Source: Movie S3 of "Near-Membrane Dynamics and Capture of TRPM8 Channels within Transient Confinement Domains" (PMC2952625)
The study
The authors express GFP-tagged TRP ion channels in cultured cells, film them by TIRF microscopy, and track single fluorescent particles to describe how they behave in or near the plasma membrane. The main subject is the cold and menthol receptor TRPM8; another channel, TRPV3, is filmed for comparison.

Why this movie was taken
It is the TRPV3 comparison. It shows F11 cells transfected with human TRPV3 fused to EGFP; no drug or stimulus is mentioned. Single greyscale panel; brightness is EGFP fluorescence. TIRF excites only a thin layer next to the coverslip (within about 170 nm of the glass), so a spot's brightness also depends on its distance from the glass. The caption gives 40 s; the file has 100 frames, so about 0.4 s per frame if evenly spaced, although the Methods give 100 ms intervals (unsure). Recorded at 20 °C. No scale bar or clock; camera pixels are 67 nm, so the field is about 43 × 48 µm if not rescaled.

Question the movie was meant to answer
How do TRPV3-GFP particles behave near the plasma membrane over time, and do they move?

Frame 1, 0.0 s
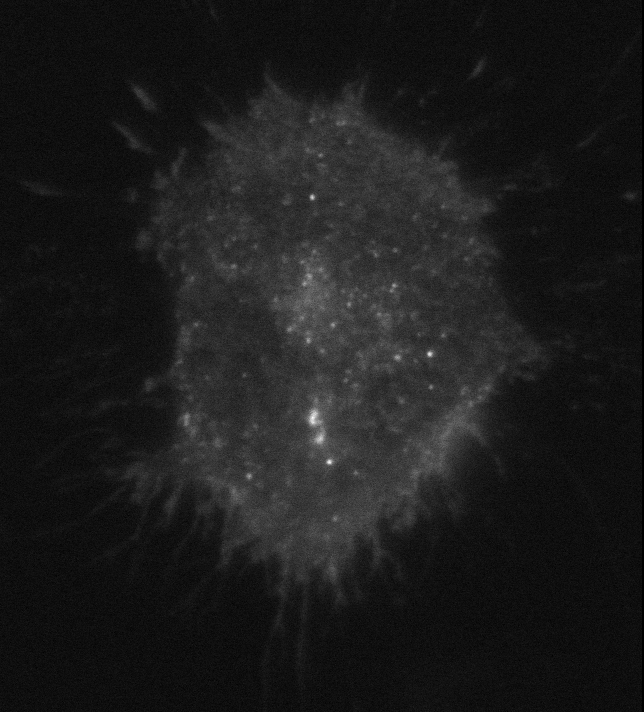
This F11 cell, a hybrid of rat sensory neuron and mouse neuroblastoma, is expressing human TRPV3-EGFP, a cation channel built from four subunits. In skin keratinocytes TRPV3 opens with warmth, so at 20 °C and without agonist most channels here are probably closed; the movie probes where they are and how they travel, not whether they conduct. Channels made in the ER normally reach the surface in vesicles carried along the cytoskeleton, then diffuse in the membrane, cluster, or return by endocytosis.

At the start, TRPV3 is spread as a diffuse haze over the cell's footprint and extends into the thin spikes and fibres at its margin. Those spikes hold little internal membrane, so some channel has probably reached the plasma membrane, as tagged mouse TRPV3 does in HEK293 cells (PMC13351909), though ER lying close to the glass could add to the haze over the body. Many small puncta sit within it, densest near the cell centre, and a few are much brighter. They could be transport vesicles, endosomes or channel clusters in the membrane. A larger two-lobed body is probably an endosomal compartment or several vesicles packed together. A lysosome is possible but less expected: in HEK293 cells TRPV3 was not seen in LAMP1-marked lysosomes unless its partner TMEM79 was added (PMC13351909). Dimmer areas may hold fewer channels or lie farther from the glass. Only later frames can tell which particles are tethered, diffusing or transported.

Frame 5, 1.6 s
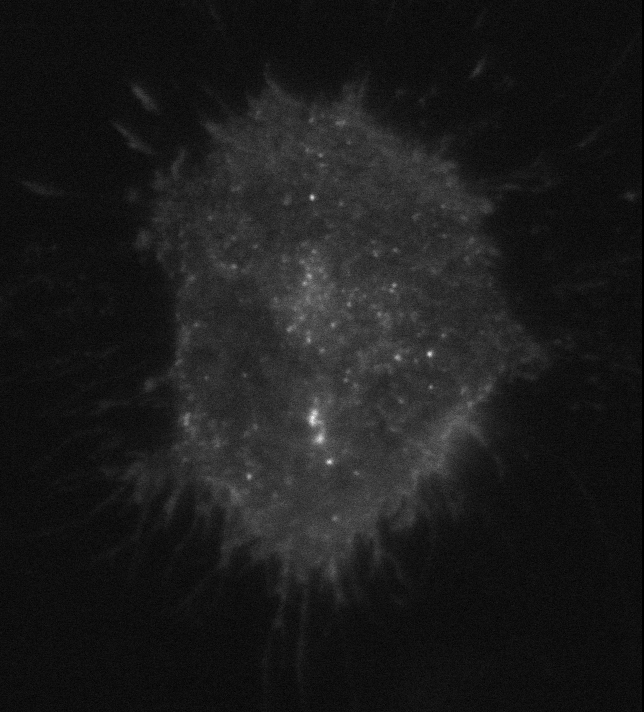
The brightest TRPV3 particles are held in place over this interval, as are many of the dimmer puncta around the cell centre. They keep their positions relative to one another, and the two-lobed body keeps its place and shape. Motors typically carry vesicles at around half a micrometre per second or faster, so even this brief window should have revealed a sustained run; none is clear among the bright particles. Free diffusion at rates common for membrane proteins, about 0.1 µm²/s, would also probably have shifted them visibly.

These particles are therefore probably vesicles or endosomes caught in cortical actin or docked under the membrane, or channel clusters anchored within it. Immobility alone cannot separate these options, and a pause between runs remains possible. Some faint puncta come and go near the noise level, so I would not call them arrivals, fusions or departures. The haze and marginal spikes are essentially unchanged, though individual channels could be diffusing within them unseen.

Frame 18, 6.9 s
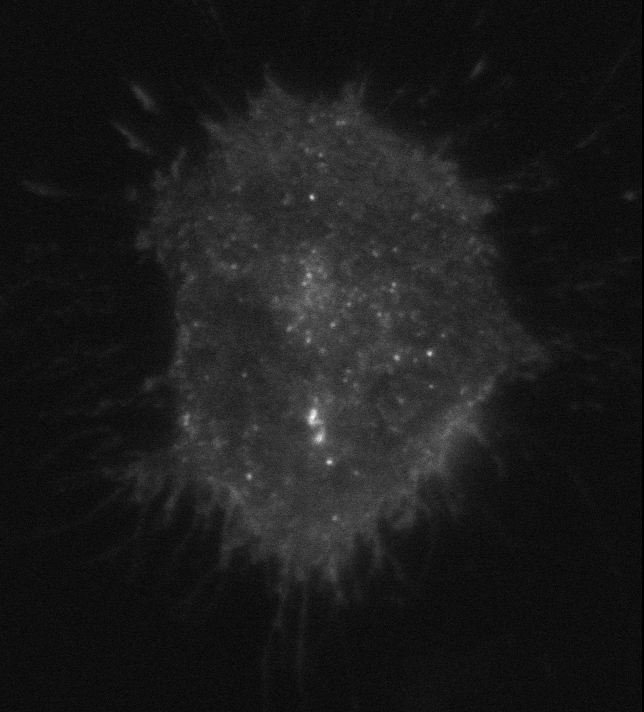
TRPV3 particles stay confined through this longer interval, which makes a brief pause between runs a less likely explanation for the whole population. The brightest puncta, and many dimmer ones around the cell centre, hold their positions to within roughly 0.1 µm. Diffusing freely at 0.1 µm²/s, they would typically have moved more than 1 µm in 5 s. Even if the true frame interval were 100 ms, the expected shift would be about 0.7 µm, so tethering is still the better reading.

The bright puncta also keep similar brightness, so they are probably not being drawn deeper into the cell or losing their channels by fusion. That fits vesicles held in cortical actin or anchored channel clusters, and still does not separate them. The two-lobed compartment remains in place, with at most a slight rearrangement between its lobes. The cell margin and its spikes are steady too, so the cell itself is not visibly spreading or retracting.

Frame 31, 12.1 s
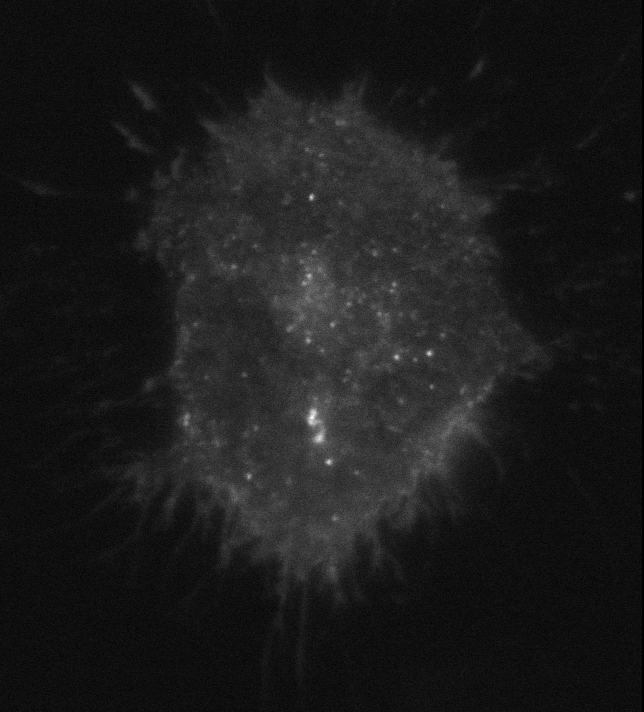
TRPV3 particles remain tethered, and the longer record tightens the limit on their mobility. The bright puncta and many dimmer central ones still sit within about 0.1 µm of where they started. Over 12 s that implies an effective diffusion coefficient of only a few 10⁻⁴ µm²/s, or about 10⁻³ if frames were 100 ms apart. That is roughly a hundredfold or more below free membrane diffusion, so a lasting attachment to the cortex or a confining scaffold is probable. No directed run stands out, and none of the bright puncta is lost.

A faint punctum between the pair toward the right side of the cell, already in place before, becomes distinct between about 8 and 11 s while staying put. It may be a vesicle settling closer to the glass or simply coming into better focus.

The two-lobed compartment's upper lobe begins to resolve into two spots about 0.4 µm apart. The compartment's total fluorescence holds steady, while the fine texture of the haze starts to soften, so the focal plane is probably shifting slightly and revealing structure that was already there. Packed vesicles or a folded endosome would look like this; nothing buds away. The marginal spikes hold steady.

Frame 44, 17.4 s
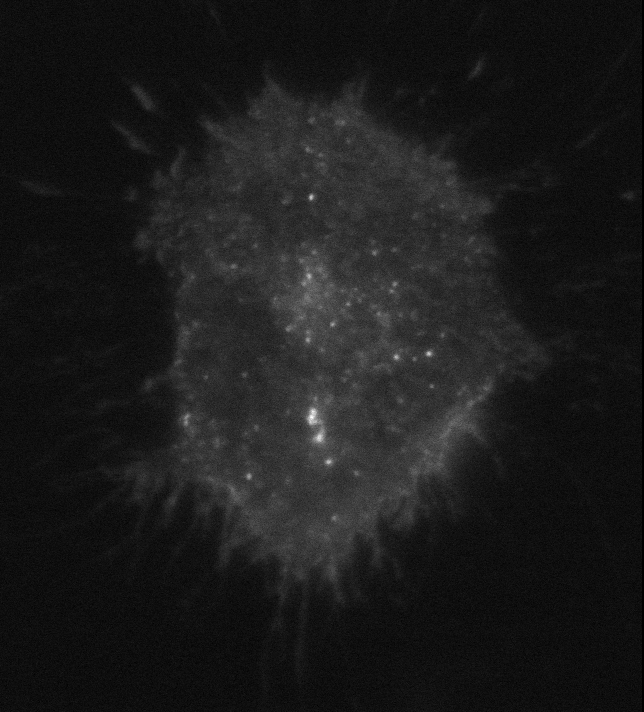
TRPV3's bright puncta hold their places, and close neighbours, such as the pair toward the right side of the cell, keep their spacing without merging. Their attachments therefore last at least 17 s, far longer than the brief halts typical of vesicles switching between microtubule runs.

A few dim particles do change. Just inside the cell margin beyond that pair, an elongated patch parts into two, and its brighter member comes to rest about 0.2 µm from where the patch was centred. It covers this in a few seconds, about 0.05 µm/s, a tenth of usual motor speed, so two vesicles or clusters easing apart is likelier than a motor run. Between the isolated bright punctum and the nearest margin, one dim punctum loses about a quarter of its brightness without broadening, while its neighbour becomes clearly brighter. Small depth changes, or loss and gain of channels, could each explain that.

At 20 °C motor transport is generally slower than at 37 °C, but cold alone is a weak explanation: TRPM8 vesicles in HEK293 cells and sensory neurons still averaged 0.58 µm/s in TIRF at 25 °C (PMC4742910). Cooling would not stop small particles diffusing either, so a physical tether or confining cortex is still needed.

The two spots in the compartment's upper lobe stay in place, with no budding or splitting. The cell margin is also stable.

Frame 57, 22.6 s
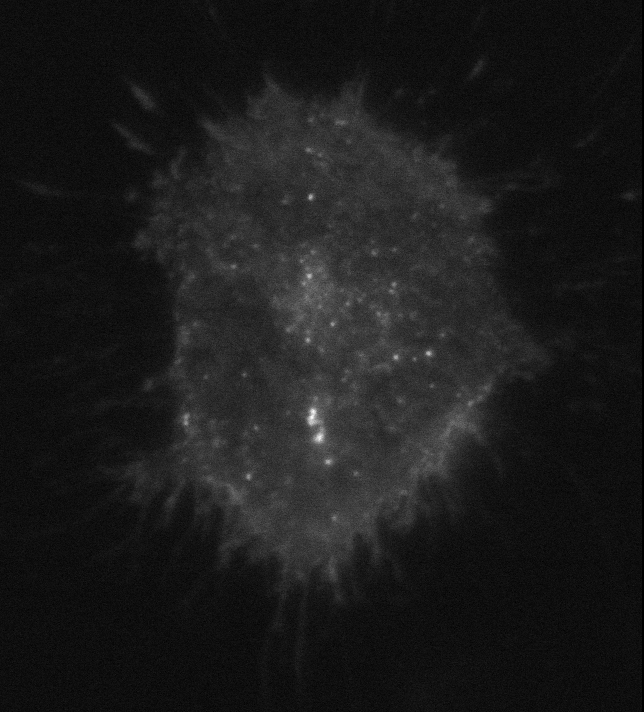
TRPV3 particles did not visibly change their behaviour: the bright puncta and the recognisable dimmer ones around the cell centre stay anchored, with no directed run, merger or clear loss. Their attachments have now lasted about 22 s. Steady position and brightness do not mean the same channel molecules remain in each spot, however. If some puncta are clusters in the membrane, channels could exchange with the surrounding haze unnoticed; photobleaching one spot and watching for recovery would test that.

The two-lobed compartment still shows a paired upper lobe joined to the lower one by a bend. Because this form persists, it is more likely several closely packed vesicles or a folded endosome than an organelle in the act of dividing.

The isolated TRPV3-bearing streaks beyond the cell margin also stay put. They are probably parts of filopodia or retraction fibres lying close to, and perhaps adhering to, the glass, which fits a cell that is neither spreading nor retracting.

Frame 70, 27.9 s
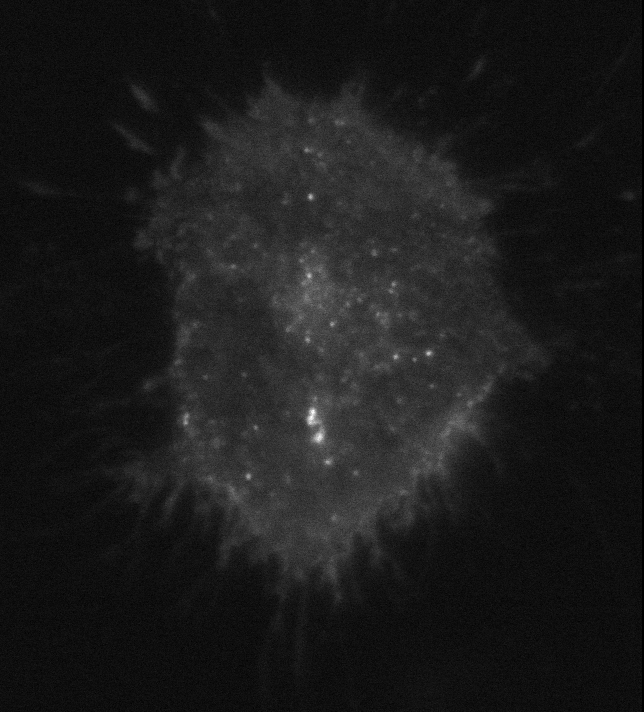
One TRPV3 particle now appears near the membrane: a faint punctum emerges beside the central cluster from about 27 s, at a place where none could be recognised at 22.6 s, and it is still strengthening. It could be a vesicle descending toward the glass or a channel cluster forming in place; no approach along the membrane precedes it. The bright puncta remain anchored, now for about 28 s, with no directed run, merger or clear loss.

The punctum just beside the lower lobe of the two-lobed compartment looks dimmer but stays in place. It has also broadened, and its total fluorescence has fallen by only about a tenth since 18 s, so most of the change is loss of focus. No flash or spreading halo accompanies it, as might be expected if a vesicle fused and released channels into the membrane.

The compartment behaves in the opposite way: its upper lobe stays resolved as two spots and its outline sharpens. If the focal plane is creeping away from the glass, the compartment probably lies a little deeper than the puncta that blur, as an internal organelle would. The marginal spikes keep their arrangement, so the cell's adhesion to the glass appears steady.

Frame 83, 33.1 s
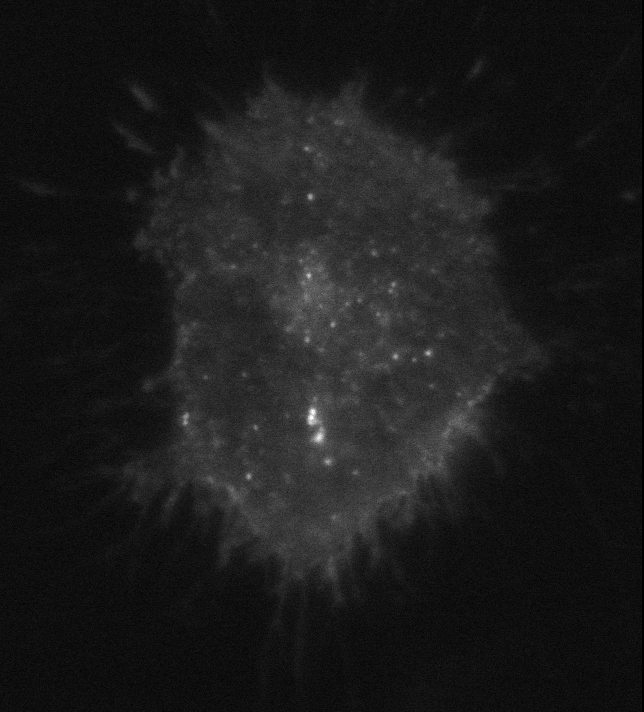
The newly arrived TRPV3 punctum beside the central cluster gains brightness until about 30 s and then holds, sitting about 0.9 µm from an older faint neighbour. Staying for several seconds after appearing, it behaves like the rest: captured or formed at one spot, with no burst of spreading fluorescence to suggest fusion. The bright puncta and recognisable dimmer ones around the cell centre remain anchored, now for about 33 s, without a directed run, merger or clear loss. The punctum beside the two-lobed compartment is still present at the same place, so it has neither fused away nor left the layer near the glass.

The compartment's two upper spots and a small paired structure at the cell's left margin are both well resolved, while puncta and haze texture at the basal membrane keep softening. Unconnected structures sharpening together as others blur points to slow focus drift rather than membrane remodelling. The compartment is best read as a stable, anchored group of vesicles or a folded endosome.

The haze's overall brightness is almost unchanged, so neither bleaching nor removal of channels is large over this interval, and the membrane has not pulled away from the glass. The marginal spikes keep their arrangement.

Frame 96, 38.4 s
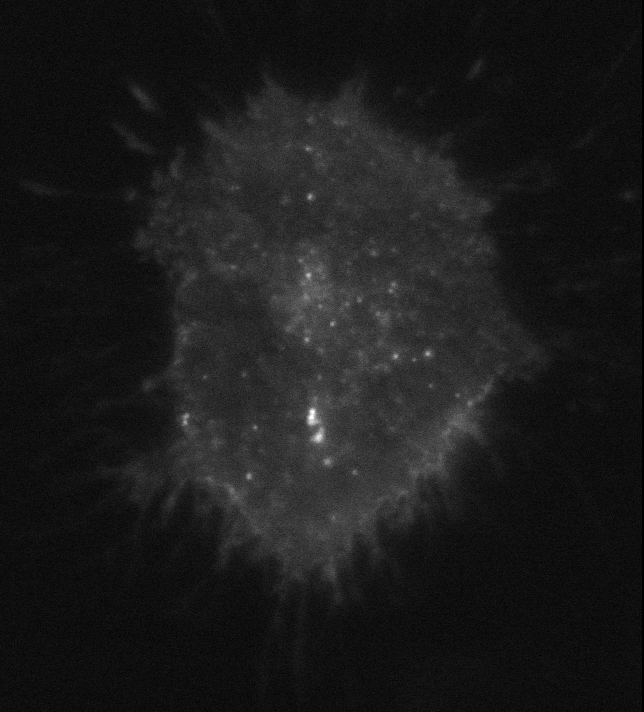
TRPV3's bright puncta stay anchored to this point, with no run, merger or clear loss. They have moved only about 0.1 µm in 38 s, mostly together, as a slight drift of cell or stage would give; relative to one another most have shifted 0.02–0.08 µm. That caps their effective diffusion near 10⁻⁴ µm²/s, and probably at a few 10⁻⁵ once the shared drift is removed, or about four times more if frames were 100 ms apart. In this cell the particles that can be followed near the membrane are essentially immobile, probably held by cortical actin or a membrane scaffold. Whether they are vesicles, endosomes or channel clusters remains open; disrupting actin or adding a membrane marker would help decide.

The punctum that arrived at about 27 s has crept 0.1–0.2 µm, still far too little for motor transport. This does not show that all TRPV3 is immobile: channels in the haze could diffuse unseen, and very faint or fast carriers could be missed.

The compartment's two upper spots and the pair at the cell margin remain resolved, while puncta at the basal membrane are broader than at the start. The compartment is therefore stable and the focal plane has shifted; the marginal spikes stay steady.

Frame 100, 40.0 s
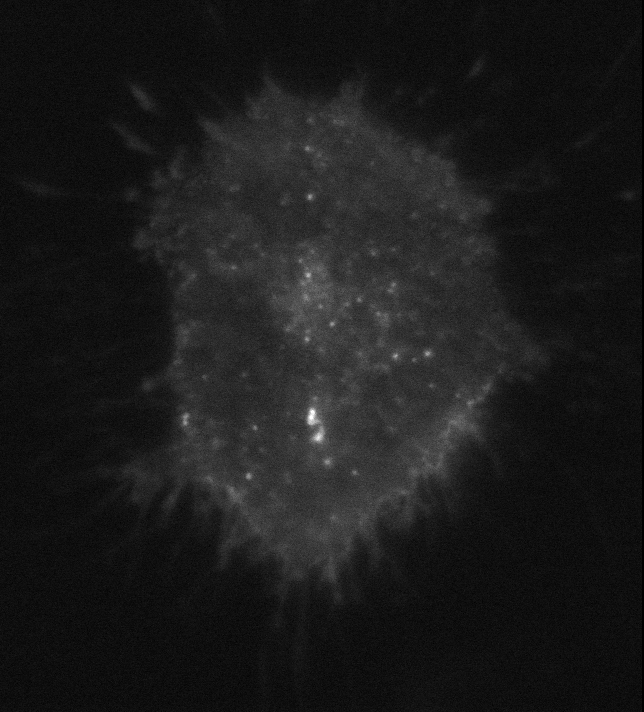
TRPV3 particles did not visibly change their behaviour over these last 1.6 s. The bright puncta, the closely spaced trio toward the right side of the cell and the recognisable dimmer central spots all stay anchored, with no run, merger or loss. The two-lobed compartment keeps its bent form and its two upper spots, and the channel-bearing haze and marginal spikes are steady.

The tether is tight as well as lasting. The centres of the brightest puncta shift by less than 0.02 µm from one frame to the next, much of which is measurement error, so they show no wide frame-to-frame jiggling within a loose cage; only motion fast enough to average out within one exposure could be hidden. The picture that remains is of stable attachment, probably to cortical actin or a membrane scaffold, in a cell that is neither spreading nor retracting. Because this is one unstimulated cell at 20 °C, the movie alone cannot say whether the immobility is a property of TRPV3, of the compartments carrying it or of these conditions.

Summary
TRPV3-EGFP normally reaches the surface in vesicles, may then diffuse, cluster or be anchored in the membrane, and can return by endocytosis. This F11 cell carries the channel as a diffuse haze, in marginal spikes and in puncta; the spikes suggest some is in the plasma membrane. From 0.0 to 40.0 s the trackable puncta stay anchored. Bright ones shift about 0.1 µm, mostly in one shared drift, and move 0.02–0.08 µm relative to one another. Cortical actin or a membrane scaffold probably holds them.

Many puncta and the haze texture at the basal membrane blur with time while the two-lobed compartment and a pair at the left margin sharpen. Total fluorescence hardly changes: the haze falls by about 3%, four isolated bright puncta stay within about 15%, and the compartment is steady after the first seconds. Slow focus drift explains most of this; bleaching is small, and the membrane has not pulled away from the glass. A few dim particles do change: one appears at about 27 s, one patch parts at 13–18 s, and some fade. The cell neither spreads nor retracts.

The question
TRPV3-GFP particles near the membrane are essentially immobile for 40 s. Among those followed, the median net shift after removing shared drift is below 0.1 µm, and fewer than 3% exceed 0.3 µm. No run at about 0.5 µm/s was found, although a carrier a tenth as bright as the brightest puncta should have shown. In the same authors' 20 s TRPM8 movies, about half or more of the few particles that could be followed moved over 0.3 µm, some at 0.8 µm/s or faster, in HEK-293T and F11 cells. The contrast is clear, but it rests on one movie of each kind, and particles were selected by brightness. The answer is partial: channels in the haze could diffuse unseen, and very faint carriers could be missed. The frame interval is uncertain, but even a 10 s record would exclude free diffusion of the bright puncta. The movie does not identify them as vesicles, endosomes or membrane clusters.

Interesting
1. The two-lobed compartment sharpens, its upper lobe resolving into two spots 0.4 µm apart from about 12 s to the end, while the punctum beside it blurs. It probably lies deeper than that punctum and is a stable group of vesicles or a folded endosome. Confidence is high for the focus difference, moderate for the depth, low for the identity. Endosome and lysosome markers, with TIRF at several depths, would test it.

2. A faint punctum beside the central cluster appears at about 27 s, brightens for some 3 s, then stays, creeping only about 0.2 µm. It could be a vesicle descending from inside the cell or a cluster forming in the membrane. Confidence is high that it is new in the imaged layer, low for the cause. A pH-sensitive tag facing the vesicle lumen would help.

3. A dim punctum between the isolated bright one and the nearest margin loses over half its brightness from about 11 s to 40 s without moving or broadening, so blur does not explain it and its decline exceeds general bleaching. Channels may be leaving it, or it may be retreating slowly. Confidence is moderate for the loss, low for the cause. A membrane marker imaged at two TIRF depths would separate these.

